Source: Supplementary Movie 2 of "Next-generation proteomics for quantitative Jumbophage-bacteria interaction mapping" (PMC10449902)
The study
The authors use size-exclusion fractionation and mass spectrometry to map protein interactions in Pseudomonas aeruginosa infected with the jumbophages phiKZ or phiPA3. These phages build a protein shell, similar in role to a nucleus, around their DNA inside the bacterium. Some phage proteins picked out by proteomics as possible shell components were then tested by microscopy.

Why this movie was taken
It is the timelapse of one candidate, gp64 (PHIKZ_p64), fused to mNeonGreen and overexpressed from an arabinose-induced construct in P. aeruginosa strain PAO1. Per the methods, cells were infected with phiKZ for 50 min at 30 °C before imaging on agar pads with DAPI. Green: gp64-mNeonGreen. Blue: DAPI, used to stain phage DNA; blue is seen in the last frame but not in the first, and when that channel was recorded is not stated. The shell itself is not labelled. Single widefield fluorescence view, 100x objective, 61 frames; frame interval not stated. Scale bar 2 µm.

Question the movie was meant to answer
Where is the tagged protein in the infected cell, relative to the phage DNA, and does its distribution stay the same or change over time?

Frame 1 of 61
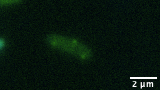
A Pseudomonas aeruginosa cell exposed to the jumbophage phiKZ is producing a phage protein, gp64, fused to mNeonGreen from an arabinose-induced construct. In other work, phiKZ builds a protein shell, mainly of gp54 (ChmA/PhuN), around its replicating DNA. The shell keeps host nucleases out, transcripts exit to be translated in the cytoplasm, and selected proteins are imported. A spindle of the phage tubulin PhuZ centres the compartment, and capsids dock on its surface to be filled with DNA (PMC8314001). The experiment asks where gp64 sits relative to that DNA: a shell component might outline it, an imported protein would fill it, and an excluded one would leave a gap.

At this moment, gp64 is spread through the cytoplasm of the roughly 3.5 µm rod, with three brighter foci: one near each pole and one at the cell's edge near the middle. I see no clear ring or central gap. The foci could be gp64 bound to phage or host structures, or clumps caused by overexpression. This cell shows no distinct DAPI signal, though a neighbour cut off by the field edge appears to have some, so neither a phage nucleus nor infection itself can be confirmed here yet.

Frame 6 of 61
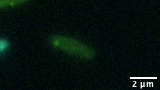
The gp64 foci turn out to be mobile or short-lived, while the rest of the protein stays spread through the cytoplasm. The foci near the far pole and at mid-cell fade within a frame or two, and for a moment no sharp focus is left. A single bright one then appears near the pole closest to the DAPI-positive neighbour and stays there, shifting slightly inward.

Probably small gp64 assemblies diffuse through the cell and cross the thin focal plane, so they seem to vanish and return. Assembly and dissolution could look the same, and without a frame interval I can't estimate a speed. This behaviour argues against large, fixed overexpression clumps, though small mobile ones remain possible. It also doesn't suggest a stable shell, as no ring or gap forms.

A trace of DAPI now shows at the same pole, about 0.2–0.4 µm from the new gp64 focus. It is barely above the cytoplasm and could be phage DNA starting to take up dye, but it is too weak to call a phage nucleus yet. The neighbour, drifting further into view, carries overlapping DAPI and gp64 signals, but too little of it is visible to identify a phage nucleus.

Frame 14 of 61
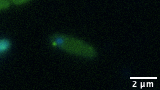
Phage DNA is probably becoming visible as a distinct body at one pole of this cell, so infection is much more likely than it looked earlier. The faint polar DAPI trace strengthens steadily, frame after frame, into a compact spot about half a micrometre wide, and shifts roughly 0.3 µm inward. In other work, nuclei of this phage family usually start near a pole, grow by replication and are pushed toward mid-cell by PhuZ filaments (PMC4244570, PMC8314001), which fits. The spot barely widens while its signal more than doubles, so gradual dye entry into DNA already packed there explains the brightening at least as well as replication or condensation; a body drifting into focus would look similar.

The gp64 focus flickers, dimming twice as the DAPI signal first strengthens and each time returning brighter, but stays within about 0.4 µm of the DNA. It keeps to the pole as the DNA moves inward, ending on the DNA's poleward flank. This persistent neighbour suggests gp64 gathers at or near the compartment's surface, perhaps at one site, although a clump crowded into the pole remains possible. It doesn't outline or fill the DNA, and the rest of the protein stays cytoplasmic.

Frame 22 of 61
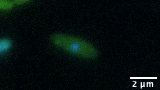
The presumed phage nucleus has moved to mid-cell and settled there. The DAPI-stained body shifts about 1 µm from the pole within a single frame interval, then stays near the centre, still about half a micrometre wide but brighter. Nothing stays behind at the pole, and its brightening continues on the same slope across the jump, so one body moving is more likely than one leaving focus as another enters. Moving and then holding is what a PhuZ spindle can produce: in other work, filaments push the nucleus inward and then balance it from both poles, usually over many minutes (PMC4244570). PhuZ isn't labelled, and sudden release from the pole could also give so abrupt a step.

The DNA body now leaves a shallow gap in gp64. Once DAPI's own contribution to the displayed signal is allowed for, gp64 is about 20% dimmer over the DNA than on either side, whereas mid-cell showed no dip before the DNA arrived. A compartment that keeps gp64 out, with cytoplasm above and below it, would look like this.

The main gp64 focus doesn't travel with the DNA. It stays near the pole, about 1.4 µm away, then blurs until no sharp focus remains. This weakens my earlier suggestion that it marked the compartment's surface. Weaker patches show briefly about half a micrometre from the DNA's centre, but no lasting rim forms. The cytoplasmic gp64 doesn't dim to match, so bleaching alone doesn't explain the loss; dissolution or drift out of focus could.

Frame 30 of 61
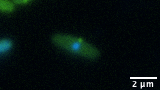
The presumed phage nucleus holds its place while gp64 assemblies come and go around it. The DNA body stays at mid-cell with only small wobbles, as expected if a PhuZ spindle or simple crowding holds it there. Its DAPI signal strengthens without clear widening, so DNA replication or packing, continued dye uptake and better focus all remain possible. The shallow gp64 gap over the DNA persists, which fits a compartment that excludes the protein.

The assembly near the first pole lingers as a blurred patch for several frames, so it probably drifted out of focus rather than dissolving at once. A gp64 focus appears at the cell's edge beside the DNA and is soon gone. One then shows briefly near the far pole, about 1.4 µm from the DNA, and later one returns to almost the first site and brightens. I can't tell whether this is one mobile particle or several passing through focus. The repeat visit lies about 0.5–0.6 µm from the DNA's centre, on one flank, so docking on the nucleus or the adjoining membrane is possible. But a focus sat at nearly the same stretch of edge at the start, before any DNA body was there, so crowding or a membrane site could hold it without the nucleus. Most gp64 stays cytoplasmic and forms no rim, so it still doesn't behave like a shell protein.

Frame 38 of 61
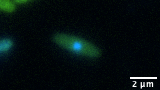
The presumed phage nucleus stays at mid-cell while its DAPI signal keeps strengthening, and gp64 assemblies pass by without remaining attached. The DNA body looks slightly wider, but this happens as its centre reaches the display limit, so I can't count it as growth. The surrounding cytoplasm also gains a faint DAPI haze, which fits continuing dye entry or out-of-focus light from the bright body; DNA replication could contribute but isn't shown.

The gp64 focus beside the DNA slides a little along the cell edge, spreads into a faint patch and is lost. After a gap, a focus shows briefly about 0.9 µm from the DNA, toward the far pole, then disappears too. This weakens the fixed docking site I suggested: a mobile particle crossing the focal plane, perhaps confined to the cell edge by crowding, explains the visits more simply, though assembly and dissolution remain possible. Most gp64 stays cytoplasmic, still dimmer over the DNA than beside it, with no rim around the DNA.

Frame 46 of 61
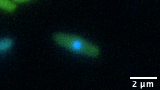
The infected cell has reached a quiet stretch: the presumed phage nucleus stays at mid-cell, and gp64 remains dispersed through the cytoplasm on both sides of it. The DNA body only wobbles slightly, which fits a compartment held by PhuZ or by crowding. Its DAPI signal is now at the display limit across the centre, so its slightly broader look is no evidence of growth, and continued DNA replication could go unnoticed.

No bright gp64 focus appears over this interval and none adjoins the DNA; only a weak patch shows on and off near the far pole, about 1.4 µm away. Other assemblies may have dissolved or may simply lie outside the focal plane; the movie can't separate these. Their absence while the DNA body persists further weakens the idea of stable gp64 docking on its surface, and no rim replaces them.

The shallow gp64 gap over the DNA, still about 20%, is easier to trust now that no focus lies near it. It makes substantial import unlikely and fits exclusion, since the cytoplasm above and below would fill in much of the gap in a widefield view.

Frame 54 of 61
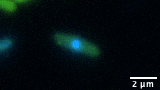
The infected cell stays essentially steady: the presumed phage nucleus holds at mid-cell, with wobbles of only about 0.1 µm, and most gp64 remains spread through the cytoplasm on both sides of it. The DNA body looks slightly elongated at the end, but it was round one frame earlier, so I don't read this as growth or deformation.

A very faint gp64 speck appears at the cell edge around the third frame of this interval and recurs to its end, toward the neighbour's side and about 1.2 µm from the DNA. The weak patch near the far pole also keeps returning, about 1.4 µm away. Both are probably small assemblies held at the membrane or in the crowded cell ends, and their distance again argues against docking on the nucleus.

No gp64 rim builds up despite the long coexistence of protein and DNA; the protein simply thins over the body. That counts against bulk recruitment to the shell. It doesn't exclude a minor bound fraction: around a body only about half a micrometre wide, a thin rim would be barely resolved in widefield and easily hidden by the overexpressed cytoplasmic pool.

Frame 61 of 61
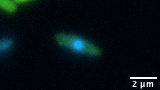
The presumed phage nucleus stays at mid-cell, and its DAPI-stained outline looks roughly 0.1 µm wider, but this probably isn't growth. The centre is at the display limit, the surrounding haze is rising, and the steep inner part of the spot has kept much the same width since it reached mid-cell. More dye or stray light explains that pattern best; slow DNA replication inside the shell isn't excluded.

The faint gp64 speck at the cell edge persists in almost the same place, about 1.3 µm from the DNA, so it is probably a real assembly, perhaps held at the membrane or by crowding. The patch near the far pole also lasts through most of these frames, in the place it has occupied on and off for some time.

Across the movie, then, the bulk of gp64 stays cytoplasmic and does not fade, its foci change, and none tracks the DNA as it moves to mid-cell. Once the DNA body is there, gp64 is about a fifth dimmer over it than beside it, as expected of a protein kept outside the phage nucleus. That gives no support for gp64 as a major shell component, though overexpression could hide a minor bound fraction, and one cell without a shell marker cannot settle it.

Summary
In other work, phiKZ encloses its replicating DNA in a protein shell that a PhuZ spindle centres, while translation stays in the cytoplasm (PMC8314001). The frame interval is not stated, so times are frame numbers. At frame 1, gp64-mNeonGreen fills the cytoplasm with a few foci, and the cell has no distinct DAPI signal. A DAPI trace appears near one pole at frames 4–6 and by frame 14 is a compact body, presumably a phage nucleus, with a gp64 focus beside it. Between frames 14 and 15 the body shifts about 1 µm to mid-cell, then stays there; the focus remains near the pole and blurs away. Foci visit the cell edge beside the body around frames 20–24 and 29–33. Later only weak gp64 patches remain, near the far pole from about frame 41 and near the first pole from about frame 49. DAPI brightens throughout and reaches the display limit by frame 37, so the slightly wider look by frame 61 is not evidence of growth. Replication, dye entry and focus could all contribute to the brightening. Neither shell nor spindle is labelled.

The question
The movie answers this largely for this one cell. Most gp64 lies in the cytoplasm, and this bulk pattern persists from frame 1 to frame 61. From frame 15, gp64 is about 15–25% dimmer over the DNA body than on either side, after allowing for DAPI's own contribution to the displayed signal; mid-cell had no such dip before the DNA arrived. That fits exclusion from the phage nucleus, softened by cytoplasm above and below, and makes strong import unlikely. The foci do change: one adjoins the DNA up to frame 14 but doesn't follow it to mid-cell, and later visits are brief. No lasting rim forms, so this cell gives no support for gp64 as a major shell component. In the relative phiPA3, tagged shell-associated proteins were seen at the shell (PMC10643120), but here the body is small and the protein overexpressed, so a minor bound fraction can't be ruled out. One cell without a shell marker cannot settle it.

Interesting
First, gp64 forms transient foci, several about 0.5 µm from the DNA body's centre. They could be phage assembly intermediates, brief docking or overexpression clumps. A focus sat at almost the same mid-cell edge in frame 1, before the DNA was there, and mobile foci also occur in the paper's companion movie of gp36, so they need not be specific to gp64 or the nucleus. I'm confident they change, but unsure of contact. Native-level tagging, a labelled shell, uninfected controls and fast 3D imaging would test this.

Second, the DNA body goes from pole to mid-cell in one frame interval, then holds. Its DAPI rise continues smoothly across the jump and nothing is left at the pole, so one moving body is more likely than two crossing focus; whether PhuZ moved it is open. In other work on a related phage, migration took many minutes (PMC4244570), so the missing interval matters. Labelled PhuZ, a PhuZ mutant and z-stacks would test this.

Third, the partly visible neighbour loses about half its gp64 signal after frame 21 while its total DAPI in view holds or rises, whereas the central cell's gp64 does not fall. Leakage of protein through a damaged envelope that admits DAPI could do this; bleaching alone fits poorly, and focus or the field edge may contribute. The gp64-bright cells in the corner show little DAPI, although uninfected cells should still hold chromosomes, so dye entry is probably uneven. Confidence is low. Propidium iodide, a labelled phage-DNA marker and uninfected controls would help separate permeability from DNA content.

